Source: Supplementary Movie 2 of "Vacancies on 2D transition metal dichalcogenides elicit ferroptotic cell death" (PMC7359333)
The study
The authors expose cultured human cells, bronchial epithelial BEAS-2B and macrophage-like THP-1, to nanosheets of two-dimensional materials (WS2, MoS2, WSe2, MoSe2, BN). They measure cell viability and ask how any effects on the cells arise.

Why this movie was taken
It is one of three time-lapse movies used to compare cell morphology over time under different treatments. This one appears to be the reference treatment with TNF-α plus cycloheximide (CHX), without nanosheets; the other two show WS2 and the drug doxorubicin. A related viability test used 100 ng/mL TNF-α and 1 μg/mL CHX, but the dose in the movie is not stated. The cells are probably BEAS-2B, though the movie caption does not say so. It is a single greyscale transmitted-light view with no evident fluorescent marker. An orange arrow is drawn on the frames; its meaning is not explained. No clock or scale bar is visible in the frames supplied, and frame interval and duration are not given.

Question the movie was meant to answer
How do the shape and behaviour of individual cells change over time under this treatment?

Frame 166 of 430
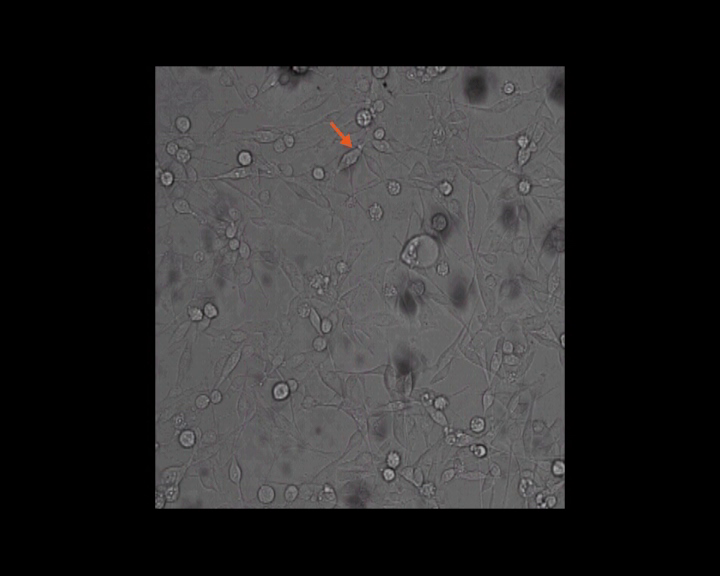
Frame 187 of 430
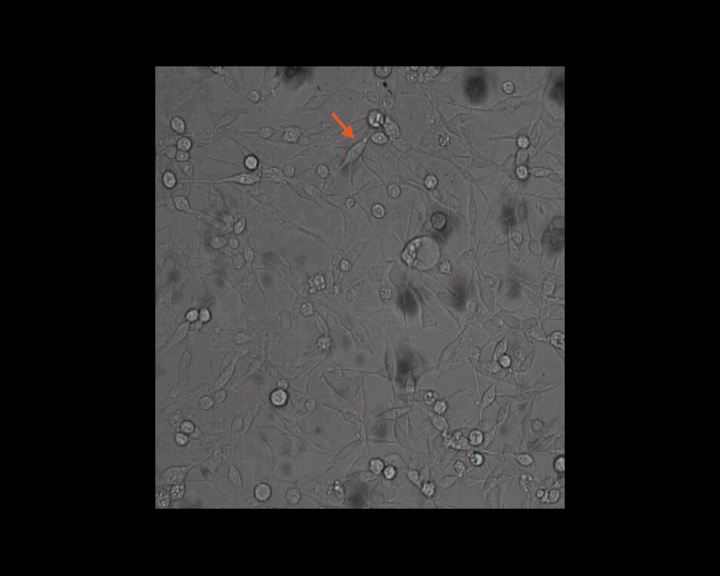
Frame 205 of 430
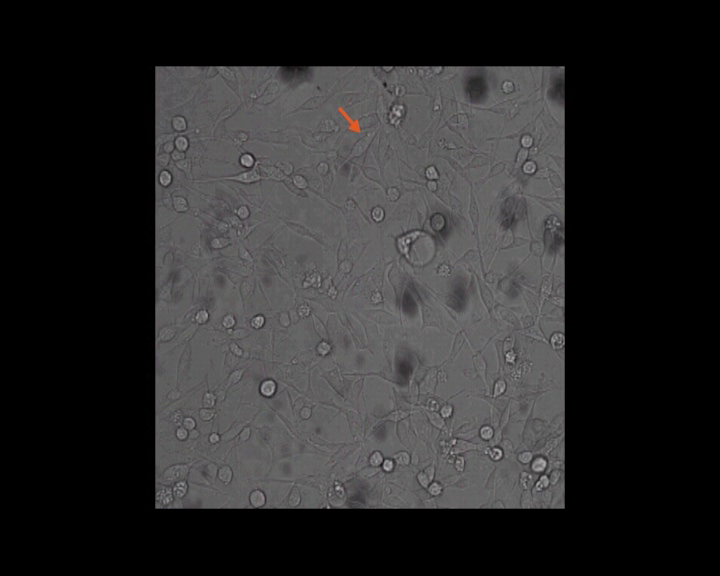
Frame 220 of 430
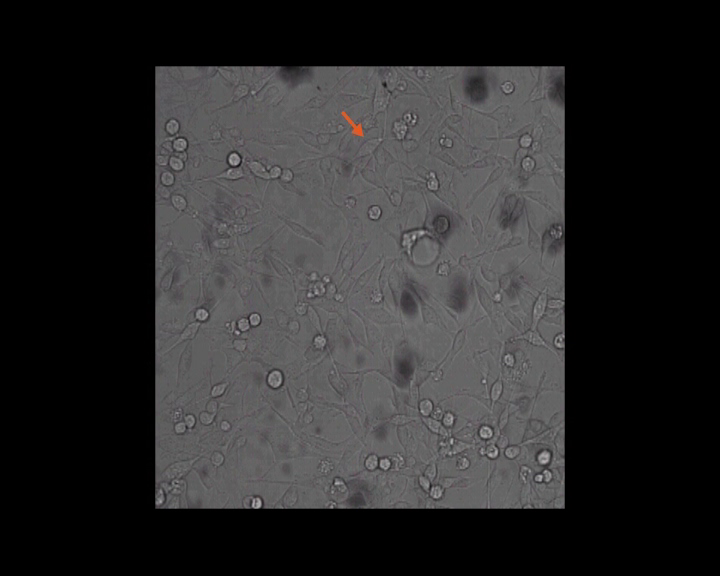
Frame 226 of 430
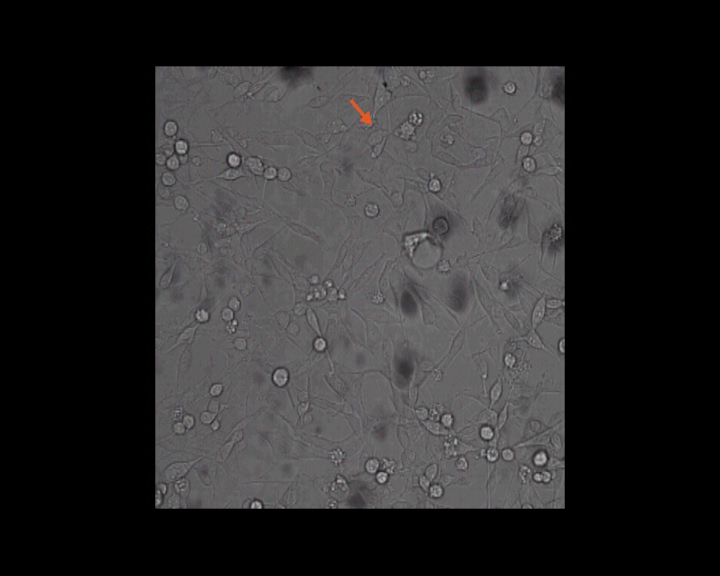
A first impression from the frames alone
A rosette condenses to small bodies, and a larger intact-looking round cell then stands at the same spot. Frames: the rosette seen from 160 shrinks to a small pair or crescent at 209-226, which Note 12 read as possible late permeabilisation. At 233 a small smooth oval is there, at 246-250 a larger body with central detail, and at 258 a rounded, sharp-edged cell; by 281 only a faint textured patch remains. Position barely changes throughout. Knowledge: cells can sometimes recover after starting apoptosis (anastasis), and epithelial cells can engulf dead neighbours. Inference: recovery, a living cell that took up the remnant and then rounded, or an unrelated underlying cell rounding at that site. Each predicts a different fate for the remnant.

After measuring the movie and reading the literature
Some blebbing cells calm down and respread
In a movie used as an example of necrosis, at least 4 of 15 other blebbing round cells that were followed became smooth and flattened out again; the cell singled out may have done the same, but engulfment by a neighbour cannot be excluded.

What cannot be tested comes first. There is no untreated movie, no death marker and no clock, so neither the cause nor the mechanism of what follows is known.

The first reader saw a blebbing 'rosette' shrink to a small body and a larger round cell then stand at the same spot. That is in the pixels. A flat cell contracts at about frame 150, blebs until about 187, sheds pieces and becomes a compact crescent. It turns into a smooth oval, dims at 237-241, and a disc grows there: fitted radius rises from about 4 to 6-6.5 px and edge contrast falls to 7 and returns to 17. No remnant drifts off; it stays inside the disc. The disc is speckled, so 'intact-looking' goes too far. Its outline then fades, granules remain, and a granular round cell later forms nearby.

What do other rosettes do? Of 15 others followed, 4 became smooth and then flat, 1 switched repeatedly between the two looks, 2 were smooth or nearly so at the end, 3 were still blebbing at the last frame, and 5 were hidden or unclear, one of which may have died. A texture census at frame 160 gave 7 single rosettes: the target, 3 that flattened, 1 persistent and 2 unclear. These are visual calls; my activity measure did not separate the states. So the rosette is reversible in at least 4 of 15 cells, in either playback direction. It is not shown to be the usual fate.

In the doxorubicin movie 0 of 5 blebbing cells respread, although one became smooth for a while before breaking up. The WS2 movie could not be scored.

For the target, recovery is favoured at only 0.45. Its disc matches recovering neighbours in size and pace of flattening. But it condensed, shed pieces and dimmed abruptly, and a flat cell already surrounded it, so engulfment (0.35) stays close. Lysis (0.14) fits the dimming but not the regained edge.

The paper uses the movie only as an example of necrosis. Its 48 h viability of about 20% (Fig. 1d) speaks against wide recovery, if the dose is the same. The nearest paper opened, PMC6414319, shows ordinary blebbing cells calming and spreading; PMC6170572 reviews recovery after apoptotic blebbing. What remains new is small: at least 4 of 15 rosettes in this 'necrosis' movie were not terminal. I lean to ordinary reversible blebbing.

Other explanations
1. Engulfment by the flat cell already at the site, about 0.35. For: outline around the crescent before the disc, remnant visible inside the disc, granules later in a granular round cell; airway epithelial cells are reported to ingest apoptotic cells (abstract). Against: no wrapping edge resolved; the disc is as large as a whole rounded cell. The deciding test, a membrane label, cannot be run.
2. Late swelling and lysis, about 0.14. For: abrupt dimming at 237-241, swelling, fading. Against: edge contrast returns from 7 to 17; granules keep moving.
3. Unrelated cell rounding while the remnant drifts away, about 0.05. Against: single frames 222-285 show no departing remnant.
4. Focus or splice artefact, about 0.01.
For the 4 of 15 that respread: ordinary non-apoptotic blebbing of loosely attached cells versus reversal of a death programme. Untested; I favour the ordinary reading by inference, as these cells keep their size.

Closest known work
Nearest opened: PMC6414319 (passages): dynamic non-apoptotic blebbing stops and cells then attach and spread; differs - freshly plated human stem cells, with caspase and mitochondrial markers, no death ligand.
PMC6170572 (passages): cells recover after apoptotic blebbing and shrinkage once the stimulus (e.g. ethanol) is washed out; differs - markers, washout.
PMC9942801 (passages): HeLa cells survive caspase activation with transient shrinkage; differs - induced caspase and reporter.
Abstract only: PMC5085711 (TNF/CHX apoptosis in L929), PMC7448217 (airway epithelial engulfment), PMC10778383 (blebbing and spread shapes in one culture).
Left as new: only that at least 4 of 15 rosettes respread in a movie labelled TNF-alpha/CHX. One search for recovery after TNF/CHX found no direct match; that is a thin search.

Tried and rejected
Threshold area merges neighbours; not used. First radial fit gave about 40 everywhere from empty bins; redone. Activity measure failed to tell blebbing from smooth. The frame-160 census picked many bright round or spread cells and missed two known rosettes; used only as a check. Windows in checks without a trackable rosette were dropped. Separate-cell rounding and focus change were tested and rejected.

